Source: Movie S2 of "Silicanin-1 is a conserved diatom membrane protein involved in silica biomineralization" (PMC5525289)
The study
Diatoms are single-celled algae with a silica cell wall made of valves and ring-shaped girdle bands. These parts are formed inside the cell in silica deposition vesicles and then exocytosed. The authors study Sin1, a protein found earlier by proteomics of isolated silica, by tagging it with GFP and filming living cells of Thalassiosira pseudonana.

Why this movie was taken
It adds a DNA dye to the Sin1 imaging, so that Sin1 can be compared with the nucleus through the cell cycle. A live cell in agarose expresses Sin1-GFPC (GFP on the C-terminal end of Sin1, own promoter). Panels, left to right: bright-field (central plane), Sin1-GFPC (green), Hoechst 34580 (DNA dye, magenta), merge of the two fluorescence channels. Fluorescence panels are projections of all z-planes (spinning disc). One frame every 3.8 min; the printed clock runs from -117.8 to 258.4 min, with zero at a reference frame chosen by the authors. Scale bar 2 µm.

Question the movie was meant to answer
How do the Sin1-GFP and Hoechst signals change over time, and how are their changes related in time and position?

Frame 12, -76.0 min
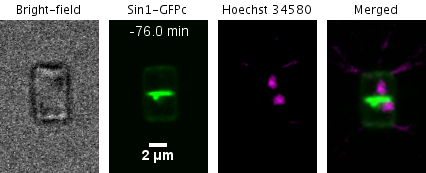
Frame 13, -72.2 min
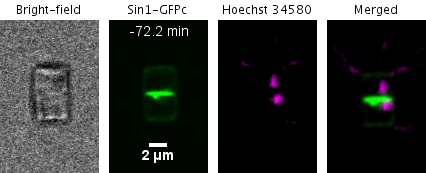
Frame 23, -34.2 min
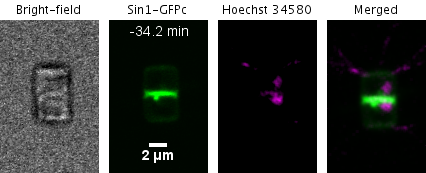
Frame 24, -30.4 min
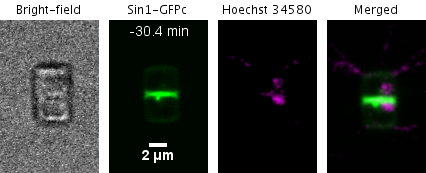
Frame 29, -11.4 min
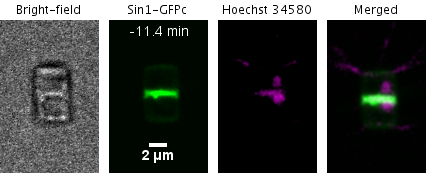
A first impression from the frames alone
Surface Sin1 drains as the plate fills and returns within one frame of its collapse. Seen: the end-wall outline loses more than half its signal while the plate grows, then returns to about its pre-division level at 3.8 min, including at the walls farthest from the plate. Bleaching cannot restore signal. Inference: a largely conserved, mobile Sin1 pool moves from plasma membrane to SDV and back, and spreads over the whole daughter in under 3.8 min, so much of it is not trapped in silica. Sin1 would then be a reused membrane component as well as a possible wall component.

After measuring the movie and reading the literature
Surface Sin1 dims, then returns at wall release
In two of two diatom cells filmed, a fluorescent membrane protein fades from the rest of the cell edge while new wall plates are built, then reappears over the whole edge of each daughter within about one frame of its plate being released; the paper already plots this and explains the return.

What cannot be tested comes first. Nothing in these movies tracks molecules, so movement between surface and plate is inferred. The whole-cell test came out against the first reader's 'largely conserved' pool.

A dividing diatom builds two valves back to back inside silica deposition vesicles (SDVs), then releases them. In 2 of 2 independent cells, Sin1-GFP fades from the cell edge while the central plate fills and returns when it is released. In Movie S2 the end walls fall from about 35.5 to 16 and return to 36. Each daughter's outline more than doubles in one frame, against a usual change of 3.5%, with no near-to-far gradient. Background and noise are steady, so display rescaling is excluded.

Movie S1 repeats it. Its daughters switch one frame apart: at 7.0 min the upper end wall is restored while the lower is still dark, and the lower follows at 10.5 min. That argues against a lamp, focus or display cause. The lower side walls were already faintly brighter at 7.0 min. Movie S3 is the same recording as S1.

The budget could be measured in one cell. With clipped plate pixels estimated by a fit checked on control frames, the total rises 39% during plate growth. Loss outside the plate equals 44% of plate gain, and at release the gain outside equals 78% of plate loss. The paper's four-cell averages agree in kind: about 50% more signal during growth and a drop at release.

So fast return by membrane fusion and diffusion is well supported. Inward transfer of surface Sin1 is possible but untested; degradation at the surface with new protein sent to the SDV would look the same. 'Not trapped in silica' holds only for the C-terminal tag: Figs 3 and S5 show the luminal part staying in isolated silica.

The source paper contains most of this. Fig 5a plots the plasma-membrane fall and rebound, the text reports identical fast kinetics and explains the return by diffusion of Sin1 over the whole plasma membrane, and Fig S8 extends it to girdle bands. A 2023 study cites it as rapid exchange. Only the surface-to-SDV half is undiscussed in what I read. The effect is real and repeats, but is largely published, so interest is low.

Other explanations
1. Display autoscaling: excluded in the main movie by constant background and noise; S1's near-blackout is partly black clipping. <3%.
2. Bleaching: cannot double signal in one frame. <3%.
3. pH quenching in an acidic SDV: the C-terminal tag is cytosolic in the paper's topology and the plate is bright while silica forms. About 3%; not tested.
4. Surface Sin1 is degraded during plate growth and the plate is filled by synthesis and internal particles; only the return is exchange. Fits the 39% rise; not excluded, about 35%.
5. Fresh secretion at t=0 instead of spread from the plate: disfavoured by the matching plate loss in the same frame. About 5%.
6. Outline is cortical endomembrane, not plasma membrane: not resolvable here, about 10%.

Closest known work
Nearest: PMC5525289 (opened), same protein and movies; the fall is plotted, the return plotted and explained, non-conservation quantified. Left as new: only the untested idea that surface Sin1 feeds the SDV.
PMC9886994 (opened, passages): cites the 2017 data as 'rapid exchange of SDV proteins with the plasma membrane'; argues the proximal SDV membrane becomes the new plasma membrane and distal membranes are discarded without endocytic retrieval; also shows a slightly unsynchronised daughter pair, like S1.
PMC6599040 (opened, keyword passages): Sin1 knockout; the passages returned did not touch this redistribution.
PMC5647440 (opened, passages): another SDV-membrane protein family (SAPs), luminal GFP trapped in silica; the passages returned show no surface drain or return.

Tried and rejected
First integration used a crop that cut off the cell bottom; redone. S3 dropped as a repeat. Conservation could not be tested in S1, where black and white ends are clipped (apparent total 109k -> 152k at release). A rise outside the plate at -95 min is seen in both cells, but in the main movie a bright particle moves out of the plate band then, so baselines use frames 1-5. Unclipped budget (loss 52% of gain, from frame 5) is superseded by the fitted one (44%). S1's x491 step is division by a clipped near-zero and is not used. S1's lower daughter already shows a faint side-wall rise at 7.0 min (20-30 near and far, end wall still 8), so its release is not perfectly a single step.

